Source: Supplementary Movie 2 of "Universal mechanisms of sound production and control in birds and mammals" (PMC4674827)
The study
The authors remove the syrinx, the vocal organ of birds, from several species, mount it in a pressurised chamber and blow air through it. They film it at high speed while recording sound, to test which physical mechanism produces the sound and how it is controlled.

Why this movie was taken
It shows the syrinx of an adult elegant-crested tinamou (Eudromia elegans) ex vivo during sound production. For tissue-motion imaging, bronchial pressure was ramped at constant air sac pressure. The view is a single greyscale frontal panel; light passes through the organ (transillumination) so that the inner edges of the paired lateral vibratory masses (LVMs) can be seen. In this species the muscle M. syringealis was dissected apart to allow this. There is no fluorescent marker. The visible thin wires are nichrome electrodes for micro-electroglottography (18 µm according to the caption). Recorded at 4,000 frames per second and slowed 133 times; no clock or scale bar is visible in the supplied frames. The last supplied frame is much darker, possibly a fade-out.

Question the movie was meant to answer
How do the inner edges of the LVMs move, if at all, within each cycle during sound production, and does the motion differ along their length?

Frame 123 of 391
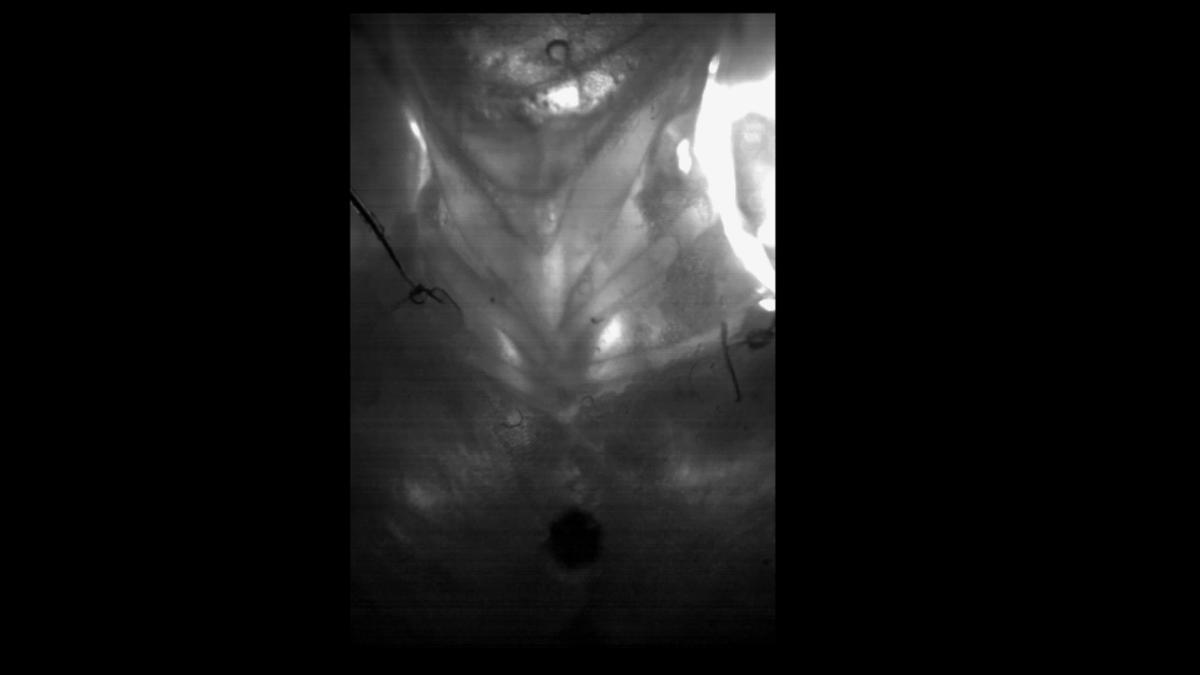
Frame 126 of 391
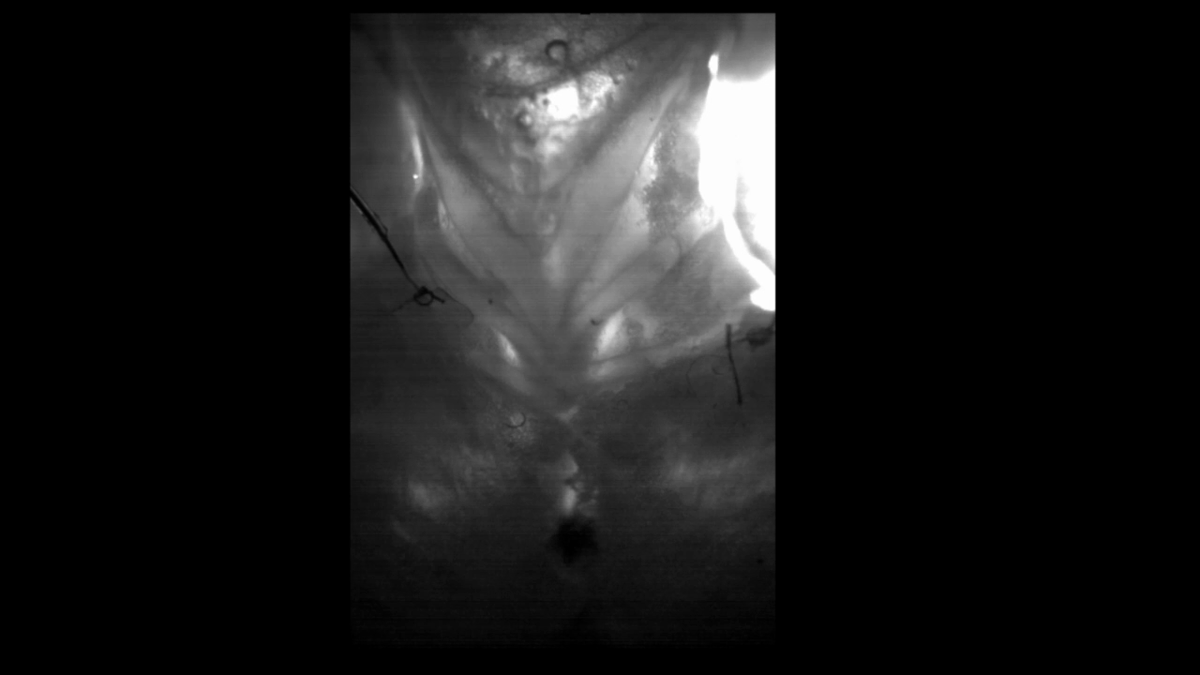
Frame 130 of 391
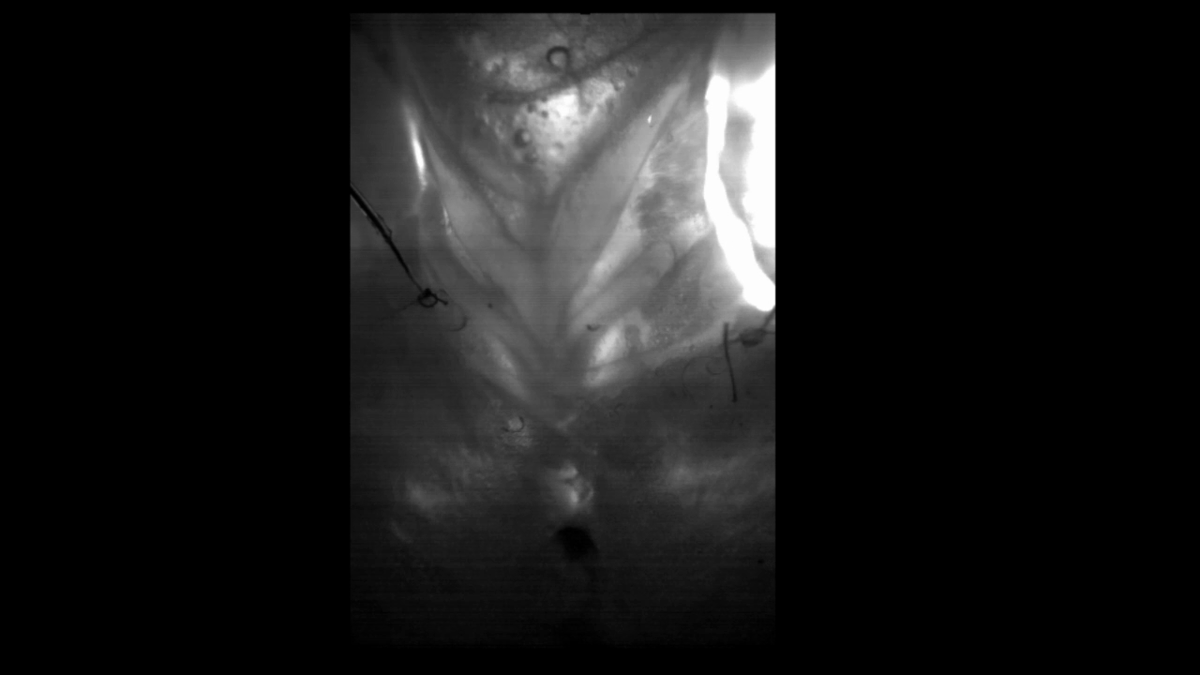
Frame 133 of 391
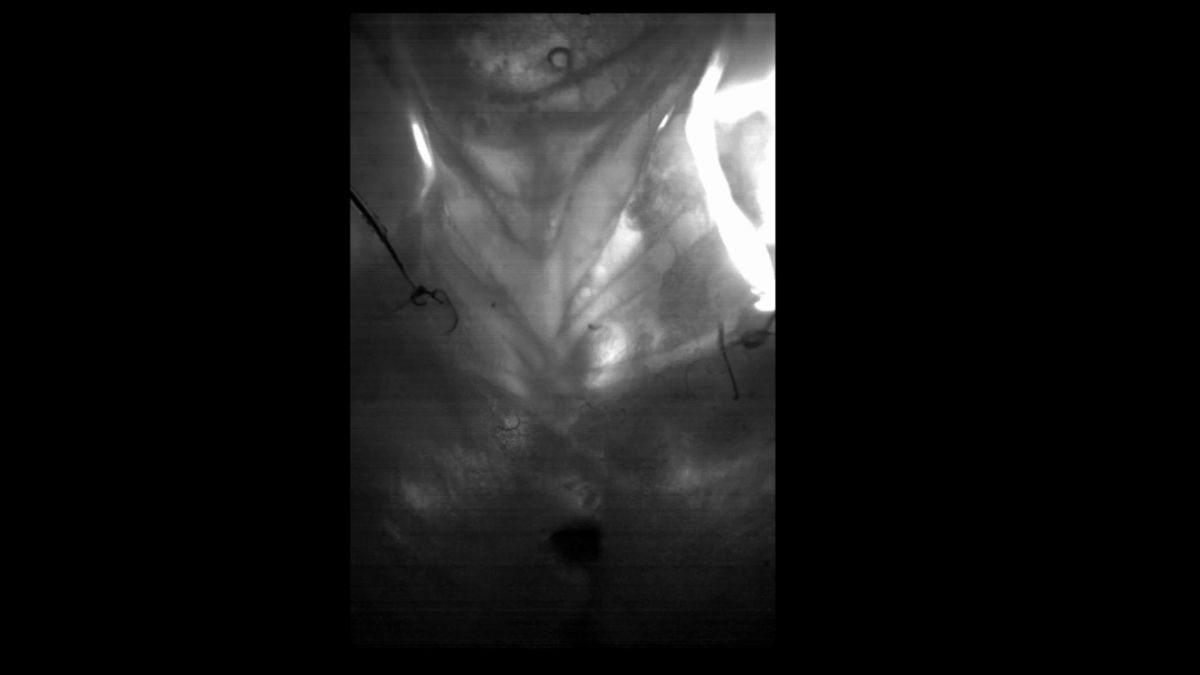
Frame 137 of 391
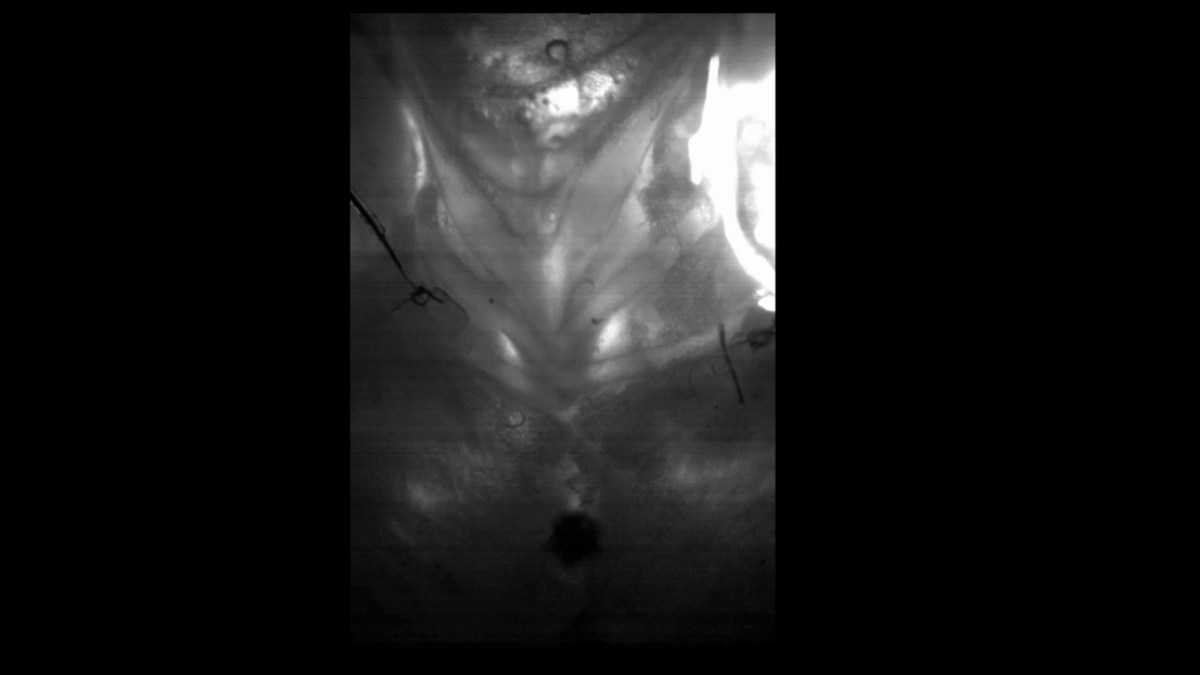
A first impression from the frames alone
Nearly all the extra cycle time goes into the open phase; the covered phase keeps a nearly fixed duration. Seen: in the kymograph the bright windows widen from cycle to cycle, while the dark intervals between them stay about as wide and the closing edge stays steep. From the notes' estimates, dark time is about half of a 13-frame cycle early and about two fifths of a 16-17 frame cycle late, so about 6.5 frames both times; lit time grows from about 6.5 to about 10 frames. Inference: this is not a uniform slowing of a resonator, which would stretch all phases. The closing and covered part may be set by local tissue recoil or collision, while the open part follows the imposed pressure or resting gap. If so, pitch and open quotient are tied together in this syrinx.

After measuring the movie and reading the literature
Slowing bird voice box stretches each cycle unevenly
In one film of a blown tinamou voice box whose pitch falls, the time its upper edges stay together hardly changes while the time they stay apart lengthens, but the lower edges do the reverse, so the airway itself is not shown to be open for longer.

Three tests this claim needs could not be run. The file has no pressure, sound or contact signal; no other movie gave a usable pitch sweep (0 of 5); and in this clip period rises with time (r = 0.98), so pitch cannot be separated from drift or posture. What follows describes one clip of one tinamou preparation, 17 cycles.

The first reader saw the dark interval at the cranial midline keep its length while the bright interval grew. That is there. The period lengthens from 12.7 to about 16 frames, roughly 315 to 250 Hz; dark time stays near 7 frames and lit time grows from 5.8 to 8.6. In 14 of 14 later cycles dark time is shorter than uniform stretching predicts, and in 12 of 14 it is within 10 % of its starting value. A synthetic uniform stretch gives slope 0.53; the real slope is -0.26 to 0.17 at thresholds up to 65 %, and 0.33-0.38 at 75 %. It is not strictly constant: it falls, then rises, and cycle-to-cycle differences give 0.82, though with shared timing jitter.

The reading as an "open phase" is not supported. The lateral masses meet along a length, and Fig. 2 shows their two ends opening in alternation. At the caudal end the pattern reverses: dark time exceeds the uniform prediction in 14 of 14 cycles and lit time stays within 10 % in 13 of 14. The interval that reliably stretches, slope about 0.62, has the cranial window lit and the caudal gap dark. That the airway is then blocked caudally is inference.

The paper already plots the airway-level quantity. Fig. 5b gives tinamou open and closed fractions over 229-320 Hz with little trend; read by eye, closed time grows with slope 0.61-0.80 and open time 0.20-0.39. That gives no support for a fixed closed time or a pitch-locked open quotient.

Cause remains open. A constant wave speed (Fig. 4b) is not enough, because the caudal-to-cranial peak lag grows with period. A changing pressure or posture is possible: tissue drifts about 15 pixels and its motion shrinks. Collision and recoil are untested.

The nearest paper opened is the source itself. Duty-cycle change in pitch glides is also known in singers. What is left is modest: opposite duty-cycle changes at the two ends of the vibrating masses within one glide, not seen in the text and figures I read.

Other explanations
1. First reader: only the open phase lengthens; covered phase set by recoil or collision. For: cranial dark time nearly flat. Against: caudal site reverses (15 of 16 blocks); cranial and caudal openings alternate; Fig. 5b puts most extra time in the closed state. About 10 %; recoil and collision untested.

2. Drift or threshold artefact. For: drift about 15 px, point scatter, 3 of 24 cranial blocks the other way, high thresholds raise the slope. Against: three registrations agree, and the control gives 0.53. About 10 %.

3. Fixed travel time of the caudo-cranial wave (Fig. 4b, constant speed with F0). For: caudal-on to cranial-on does not lengthen (5.0 to 4.1 frames). Against: peak-to-peak lag grows 5.3 to 6.8 frames, slope 0.42, about in proportion to period. About 15 % as a part-cause.

4. Posture or pressure changing along the ramp: ring motion shrinks from about 10 to 7 px while tissue drifts, and time is confounded with period. Cannot be excluded; about 45 % as contributor, compatible with the seen pattern.

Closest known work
PMC4674827 (the source; opened): nearest. Same species and method; Fig. 5b plots whole-airway open and closed fraction against F0. What is left as new: cycle-by-cycle durations within one glide, and opposite behaviour of cranial and caudal sites, in one clip.

PMC5414960 (opened): open quotient during pitch glides in sopranos, high-speed video; mean open quotient rises with pitch, and closure durations increase or decrease between transition patterns. Same: duty cycle shifts with pitch. Different: live human larynx; opposite direction to the cranial lit fraction here.

PMC6366696 (opened): syrinx acoustic theory; the words searched gave nothing on phase durations.

PMC5595934, PMC7794390 (search openings only, not opened): songbird vocal-fold mechanics; excised larynges. No matching result seen there.

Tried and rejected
Rejected: duplicate frames and fade; drift as the sole cause; uniform stretching at the two sites; constant peak-to-peak transit.

Went against or weakened my reading: cranial dark time falls then rises, and its difference slope is 0.82±0.20; caudal difference slope 0.58, near uniform; 3 of 24 cranial blocks exceed 0.53; 75 % threshold 0.33-0.38; scatter of single points. Other markers stretch less one-sidedly: ring half-phases 0.31 and 0.66, wire half-phase 0.37±0.07. A streak on the left flank gave 1.21±0.08, so the flat slope is local to the cranial window.

Could not be run: a test against pressure, sound or electroglottography; a second pitch sweep; tracing the true edge gap.

